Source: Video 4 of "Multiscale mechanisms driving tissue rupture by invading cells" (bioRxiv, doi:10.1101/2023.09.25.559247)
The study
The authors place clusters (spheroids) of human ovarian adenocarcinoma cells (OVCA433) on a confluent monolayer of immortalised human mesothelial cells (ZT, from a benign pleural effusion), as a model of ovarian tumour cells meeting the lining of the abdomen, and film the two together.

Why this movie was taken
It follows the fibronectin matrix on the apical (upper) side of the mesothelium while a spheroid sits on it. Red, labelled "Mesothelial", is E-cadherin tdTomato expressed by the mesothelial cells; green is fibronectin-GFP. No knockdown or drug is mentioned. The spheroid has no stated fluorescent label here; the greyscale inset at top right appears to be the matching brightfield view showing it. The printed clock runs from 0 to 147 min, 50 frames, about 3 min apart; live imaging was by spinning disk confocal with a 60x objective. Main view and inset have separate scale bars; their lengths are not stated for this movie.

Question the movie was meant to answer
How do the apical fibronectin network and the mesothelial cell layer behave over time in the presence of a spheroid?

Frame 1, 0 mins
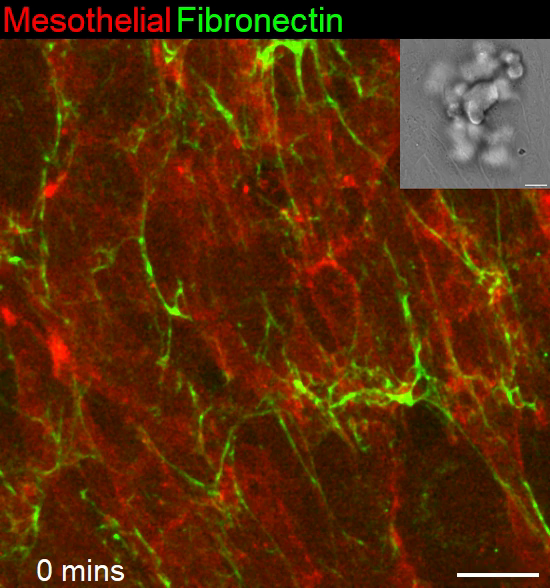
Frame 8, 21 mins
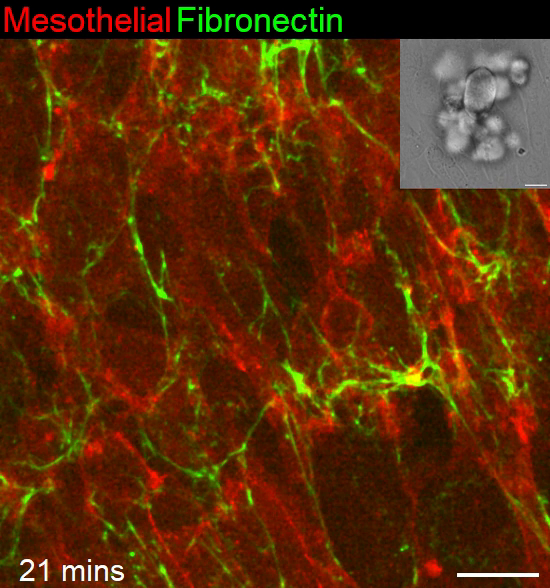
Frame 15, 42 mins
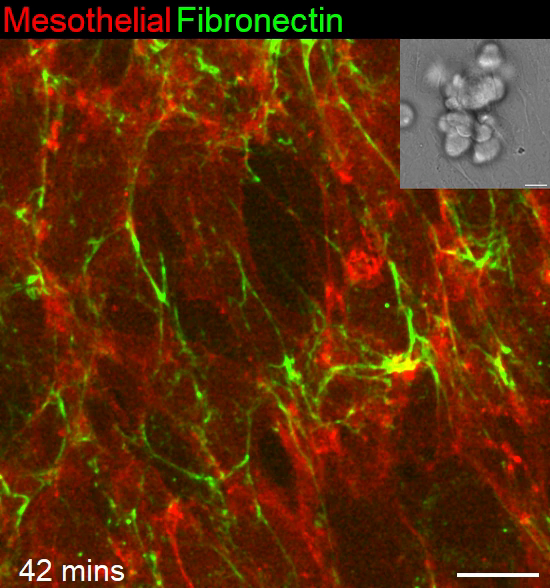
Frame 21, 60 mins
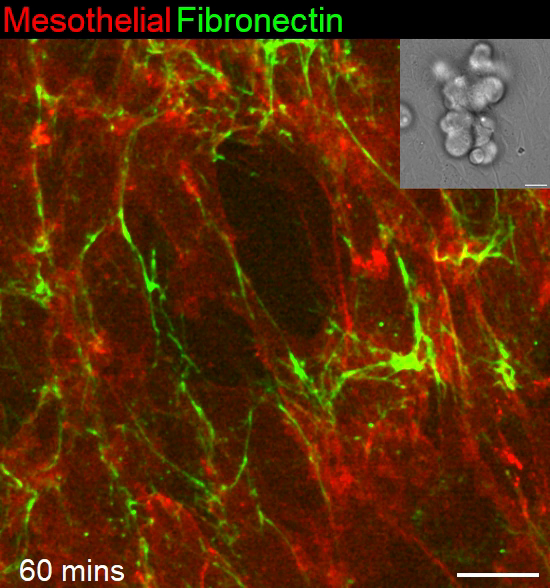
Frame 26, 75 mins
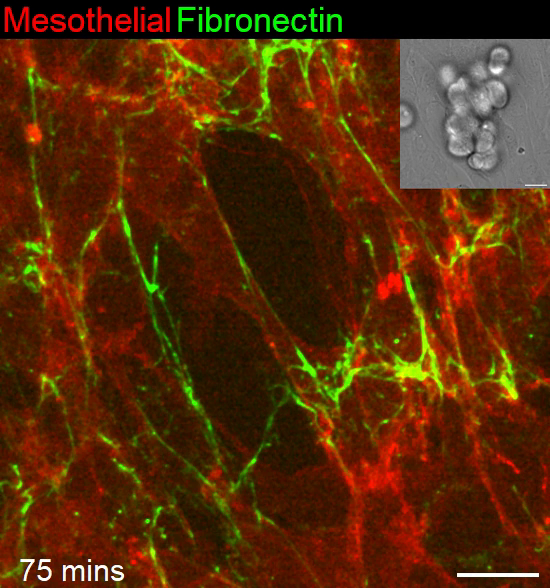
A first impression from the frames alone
One fibronectin junction stays almost fixed while the mesothelium withdraws past it and neighbouring cords move. Seen: the V-shaped junction inside the sheet at 0 min is still near the same place at 147 min, now in E-cadherin-poor space. Meanwhile the outer cord moves outward and the node's left arm moves inward by clearly larger distances. My notes stressed that fibronectin is carried along with the cells, but this junction is not. Inference: the apical network may have anchored points, perhaps to basal matrix, substrate or a tumour cell, past which cells slide. Cells would then let go of the matrix rather than drag it. Balanced pulling from three arms could also hold it still.

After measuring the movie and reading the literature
The "fixed" fibronectin junction actually moves
A fork in the fibronectin mesh that seems to stay still while mesothelial cells retreat has in fact moved about half a scale bar, and a neighbouring part of the mesh that drifted into its old position makes it look fixed.

What could not be tested comes first. Whether the junction touches substrate or a tumour cell needs depth data, and whether it bears balanced tension needs laser cutting; neither exists here. No other opened movie labels fibronectin, so everything concerns one junction in one movie.

The first reader saw a fork in the fibronectin mesh at the same place at the start and end, while mesothelial cells withdrew and other cords moved, and suggested anchored points past which cells slide. The appearance is easy to see: a fork lies near (213,452) at 0 min and near (213,459) at 147 min, and E-cadherin there falls from 111 to 41. The outer cord moves 68-81 px and the node's left end 77 px, against a scale bar of 82 px. A debris speck shifts by about 6 px at most.

The junction itself does not stay. Followed forward, the original apex moves 34-47 px in 20 of 20 template runs and 38 px by optical flow, which also recovers a clearly moving control point. Followed backward, the lower late fork returns to within 20 px of the original apex in 18 of 20 runs. The upper late fork, now at the old position, does so in 1 of 20; it comes mostly from near the right arm, and flow agrees. The reader's refutation condition is therefore largely met. The upper fork's origin is less secure: only 12 of 20 of its tracks pass the return check, and small templates end as close as 20 px to the apex.

I first took the crops to show one fork splitting. The spacing of the tracked points (23, 19, 26 px) does not support that, and I withdraw it.

Nor is the junction unusually slow. None of 31 features tracked through the movie moved less than 20 px; the median is 56 and the junction sits around the 26th-35th percentile, with similar neighbours. No anchor is needed.

What remains is modest. The mesh ends up 13-38 px outside labelled E-cadherin, near tumour-cell edges by eye. Pulling by tumour cells and retreating mesothelium is inference, and E-cadherin-poor does not mean cell-free.

The paper uses this movie only to state that the fibronectin network fractures instead of uncoupling; the figures and supplements viewed hold no fibronectin tracking. Fibrils moved and distorted by cells are known in other cultures.

Verdict: the coincidence of position is real, the fixed junction is not, and anchoring is not supported.

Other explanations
1. Fixed anchoring to matrix or substrate (about 5%). For: forks survive in E-cadherin-poor space. Against: net motion over 30 px in 20 of 20 runs, about 12 px up then about 58 px down, versus at most about 6 px for the fiducial. z-stacks and laser cutting, which would settle it, cannot be run.
2. Attachment to a tumour cell and moving with it (about 10%, could combine with the main explanation). For: near tumour-cell edges by eye. Against: no z data, no tumour label, no correlation measured.
3. Balanced pulling by the arms as the reason for moderate motion (plausible, untested). For: low affine prediction. Against: loose fit; the junction is not still.
4. Stage drift (under 3%). Against: fiducial.
5. Cells locally letting go of fibronectin (about 30%, a separate statement). For: forks 13-38 px outside labelled E-cadherin. Against: E-cadherin-poor space may hold thin mesothelial or tumour processes. Untested.
6. The upper fork is the true original junction and tracks slid along the right arm (about 10%). For: the smallest templates end as close as 20 px. Against: flow, and the lower fork's better match to the original apex (18 of 20).

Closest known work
Nearest opened: PMC6759523 (passages), GFP-collagen in osteoblast cultures. Same: matrix fibrils locally stretched and distorted by neighbouring cells; it also summarises earlier fibronectin/fibrillin work separating tissue-scale ECM motion from local cell-driven motion. Differs: bone collagen, no tumour invasion. Left as new after it: nothing established, only one more example of a moving mesh.
PMC12012225 (passages): live collagen fibrils bundling, bifurcating and joining. Differs in matrix protein and setting.
PMC12110144 (passages): spheroids clearing mesothelium; fibronectin and myosin search terms returned only references.
PMC8337086 (abstract opening only): mesothelial flows and clearance. PMC12055646 (abstract opening only): fibronectin fibril mechanics.
The uncoupling model (source refs 11 and 12) was seen only as the source describes it; a check did not return the original.

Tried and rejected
- My own first reading that the fork splits in two: withdrawn, since flow gives near-constant spacing of 23, 19 and 26 px.
- A first combined run of jittered tracking and flow returned no output; rerun as checks.
- Green-channel phase correlation as drift: follows network deformation, unlike debris.
- Brightfield texture fiducial: correlations mostly 0.1-0.25, unusable.
- Debris centroid: superseded by template matching.
- Node's right end: forward-backward error 30 px, discarded.
- E-cadherin edge along lines through the junction: one line uninformative, the other jumped at 69 min, so junction versus nearest cell edge is not settled.
- Affine fit: loose, used only to show low motion is unsurprising.

